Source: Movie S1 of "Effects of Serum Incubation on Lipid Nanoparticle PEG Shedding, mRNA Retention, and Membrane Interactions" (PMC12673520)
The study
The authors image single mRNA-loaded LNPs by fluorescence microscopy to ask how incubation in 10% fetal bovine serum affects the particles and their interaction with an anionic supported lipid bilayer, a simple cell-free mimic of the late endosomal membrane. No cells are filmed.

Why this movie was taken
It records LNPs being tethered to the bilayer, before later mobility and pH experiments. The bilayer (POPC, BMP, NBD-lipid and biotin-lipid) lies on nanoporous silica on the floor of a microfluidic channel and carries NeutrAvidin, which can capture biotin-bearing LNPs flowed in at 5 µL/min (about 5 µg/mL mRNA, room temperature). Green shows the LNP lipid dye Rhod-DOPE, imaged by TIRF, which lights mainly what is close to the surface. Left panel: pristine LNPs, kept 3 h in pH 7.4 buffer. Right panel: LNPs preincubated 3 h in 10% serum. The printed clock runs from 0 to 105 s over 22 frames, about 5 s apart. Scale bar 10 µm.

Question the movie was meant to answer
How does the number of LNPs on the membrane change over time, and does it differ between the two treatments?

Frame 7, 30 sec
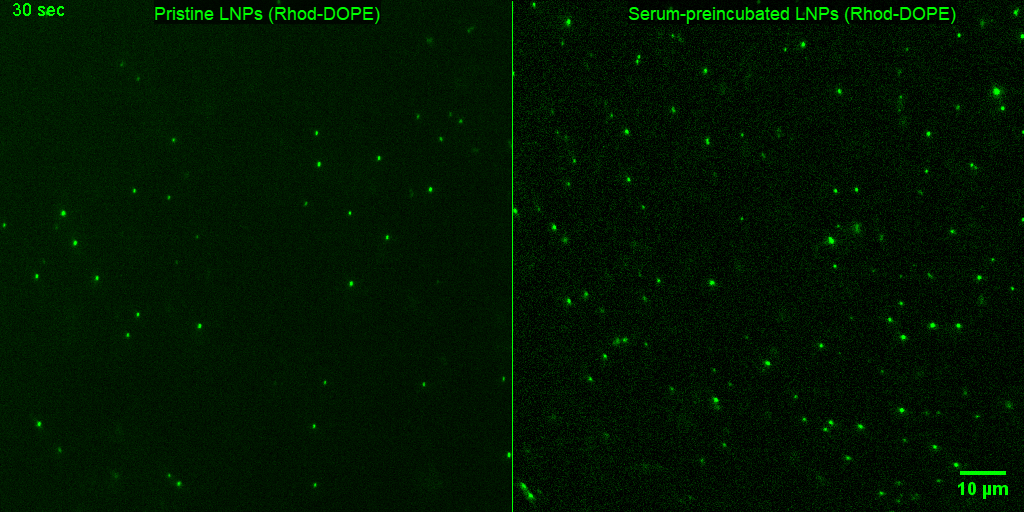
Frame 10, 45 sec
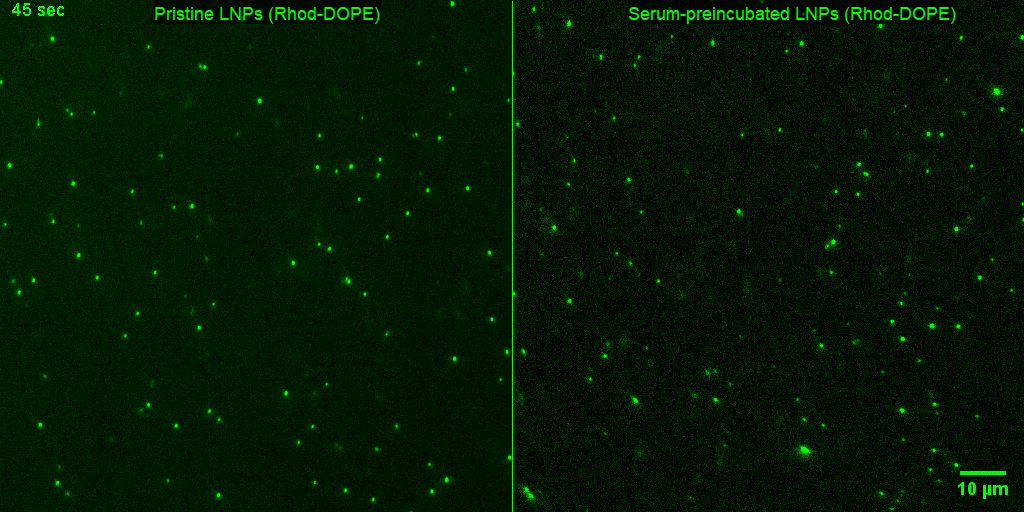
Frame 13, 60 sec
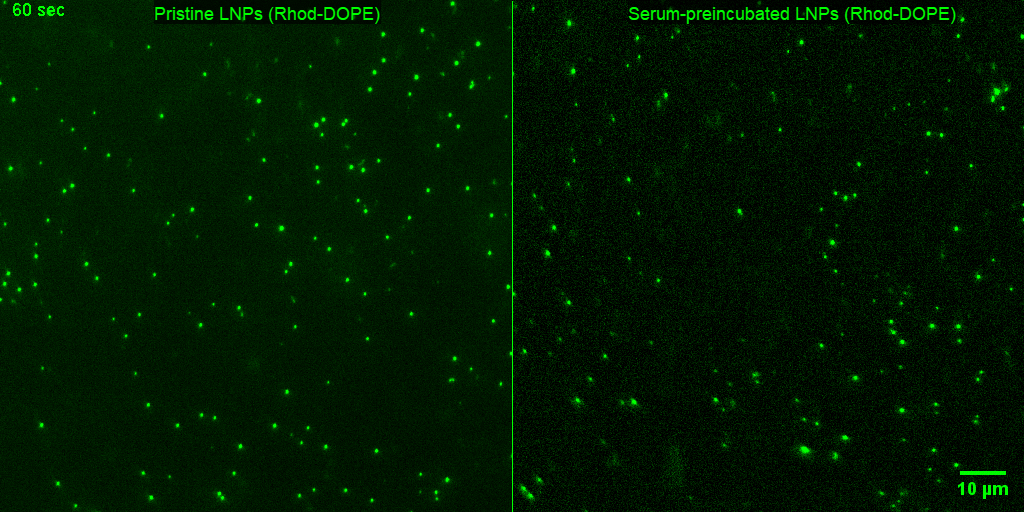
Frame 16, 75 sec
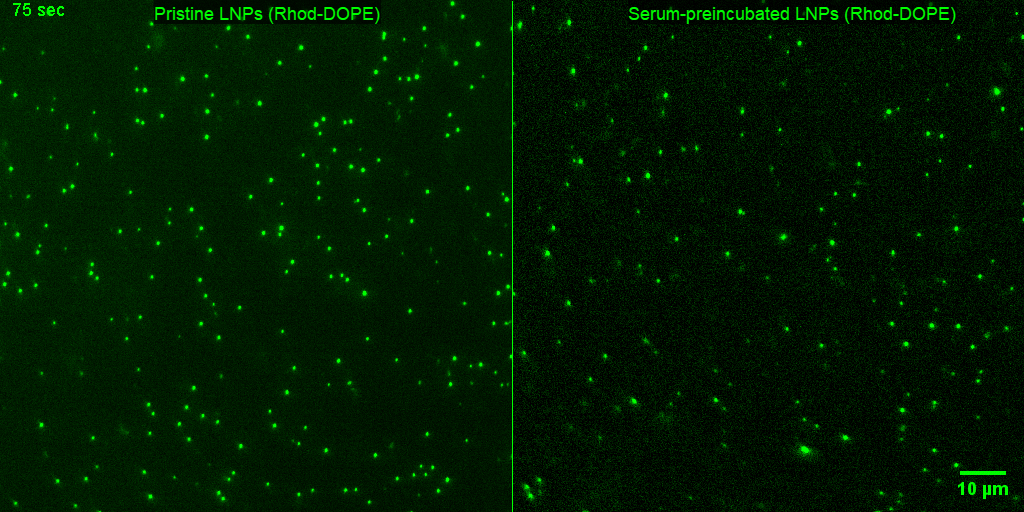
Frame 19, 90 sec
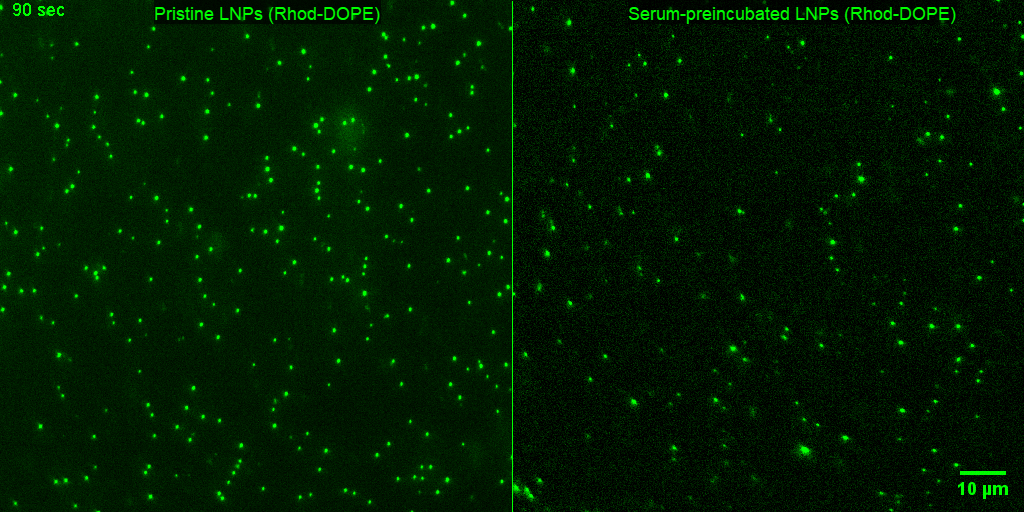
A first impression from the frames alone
Serum seems to act on the first seconds of contact, not on LNPs already anchored. Seen (earlier notes): about half of new pristine spots can still be traced 5 s later, against about a fifth of serum-treated ones. LNPs already held for 10 s persist about equally in both panels, near 93% over a further 15 s. Inference: capture has at least two stages, a reversible encounter followed by near-irreversible anchoring, and serum lowers the chance of moving from the first to the second. Established: a single biotin-NeutrAvidin bond hardly dissociates over minutes, so a visit lost within seconds was probably never biotin-bonded. The brief visitors could be free particles crossing the evanescent field, or LNPs held weakly through adsorbed protein. A mixed serum population, with some LNPs fully competent and others unable to bind, would give the same pattern.

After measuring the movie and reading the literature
Serum-treated nanoparticles rarely stay where first seen
In one film, 107 of 414 newly seen serum-treated nanoparticles were still on the model membrane five seconds later, against 282 of 448 untreated ones, while bright particles already held for ten seconds stayed equally well in both, most simply because blocked binding sites let fewer visitors become tethered.

First, what could not be tested. Calling the brief spots a bound stage needs millisecond imaging, biotin-free LNPs and biotin-stripped serum; none is available. There is one film per treatment, and Movie S2, the one other movie opened, has no injection.

What is seen. LNPs appear at a NeutrAvidin-bearing membrane and either stay or go. With tight linking, 338/660 new pristine spots and 133/589 serum spots are found 5 s later, matching the reader. Many bright pristine 'losses' are particles that slid one or two micrometres: 42% have a fresh partner nearby, against 3% by chance. Allowing for motion gives 282/448 v 107/414. The gap appears in every quadrant and survives noise added to the pristine panel.

What speaks against it. Dim new spots show no gap (21/95 v 41/169 at 100-150). Sharp spots show a smaller one (160/238 v 32/62). Adjusted for brightness, shape and time, the odds of staying are still 0.32 of pristine. Rescaling thresholds by 2.5 removes the gap, though long-held spots are similarly bright in both panels. Arrival rates are not robustly equal: 448 v 414 at one threshold but 245 v 133 among bright spots, so I do not claim that serum spares arrival. The claim of equal holding after 10 s is right for bright spots (169/173 v 50/51) and wrong overall (190/198 v 71/88).

What it means. The simplest reading is that tethering is near-permanent once biotin bonds form, and serum lets fewer visitors reach that point. The paper supports blocked sites: serum on the bilayer alone lowers binding by 62% (Fig. S2). Serum brief spots are broader than serum stayers, as moving free particles would be, and the stated concentration puts about 120 LNPs within 100 nm of the surface (inference), enough to supply them. Against this, bright brief spots are commoner in serum (5.6 v 1.8 per frame), leaving room for weak adhesion, which the authors infer from slower diffusion (Figs 1d, 4a).

What is known. The paper plots the net fivefold drop (Fig. 1c); my slopes give 4.2-fold. Brief contacts followed by strengthening adhesion are reported for influenza and modelled for SV40. New here is only the 5 s survival split and its brightness dependence. Verdict: real contrast, ordinary likely cause, two-stage capture unproven.

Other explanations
(1) Two-stage capture with a weak bound state before biotin anchoring, serum cutting the second step: about 15%. For: excess of bright brief serum spots, survival gap remaining in sharp spots, and the authors' inference of a weak attraction of coronated LNPs to this membrane. Against: free LNPs suffice numerically, serum brief spots are broader, 5 s sampling cannot show a bound brief state.
(2) Mostly display, exposure or threshold effect: about 10%. For: panels have different noise and clipping, dim spots show no gap, rescaling by 2.5 removes it. Against: similar brightness of long-held spots, noise injection, adjusted odds ratio 0.32. Exposure and laser power per panel are unknown.
(3) Mixed serum population, some LNPs incompetent: about 5% as sole cause, not separable from lower capture per visit. Fig. 1e shows heterogeneity of lipid dye v mRNA after serum, not of biotin competence.
(4) Serum LNPs moving too fast to link: unlikely (<3%) within the 12 px (about 2.6 um) tested; survival 0.25 at 4 px and 0.26 at 12 px.
(5) Progressive biotin blocking during filming: not seen, survival flat.
(6) Dye transferred to serum particles: could supply dim visitors; untested.

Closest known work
PMC12673520 (source, opened by passages): nearest. Same data; lower net binding rate and biotin blocking. Left as new: the 5 s survival of new spots (107/414 v 282/448) and its dependence on brightness.
PMC5047597 (Lee 2016, opened by passages): nearest for the kinetic idea. Influenza on supported bilayers; off-rate very high for short contacts and falling with contact time (adhesion strengthening). Differs: virus, receptors not biotin, no serum, 1 s frames.
PMC3828148 (SV40, opened by passages): model in which particles gather about 4 receptors or detach after a failed attempt; fewer receptors, fewer stably bound. No serum.
PMC9798854 (opened by passages): same group; serum corona shifts onset of pH-driven LNP binding to lower pH; no biotin tether, no brief-visit fraction in passages read.
PMC11363135 (opened by passages): same NeutrAvidin-biotin tethering, about 70 biotin-lipids per LNP; capture kinetics not analysed in passages read.
PMC9846673 (opened by passages): serum hides antibody function on single nanoparticles by TIRF; no membrane capture kinetics in passages read.

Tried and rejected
WITHDRAWN: 'equal arrival rates'. New spots number 448 pristine v 414 serum at >=100, but 606 v 670 at >=60, 353 v 245 at >=150, 245 v 133 at >=200, 134 v 55 at >=250; in late frames 16-21, 32.0 v 23.3 per frame at >=100 and 17.7 v 6.0 at >=200. The similarity at 100 reflects the threshold and a pristine channel still filling. Serum may therefore also lower bright arrivals, and how much of the 4.2-fold drop comes from survival rather than arrival is not fixed.
Rejected as full explanations: drift, noise, chance linking, lateral motion of serum spots, flicker (17/285 serum one-frame spots reappear within 5 px), progressive blocking, shape and brightness mix (odds ratio 0.32 remains).
Unresolved: free v weakly held visitors; exposure time not found. One film per treatment, so p values and intervals describe spots, not replicates.

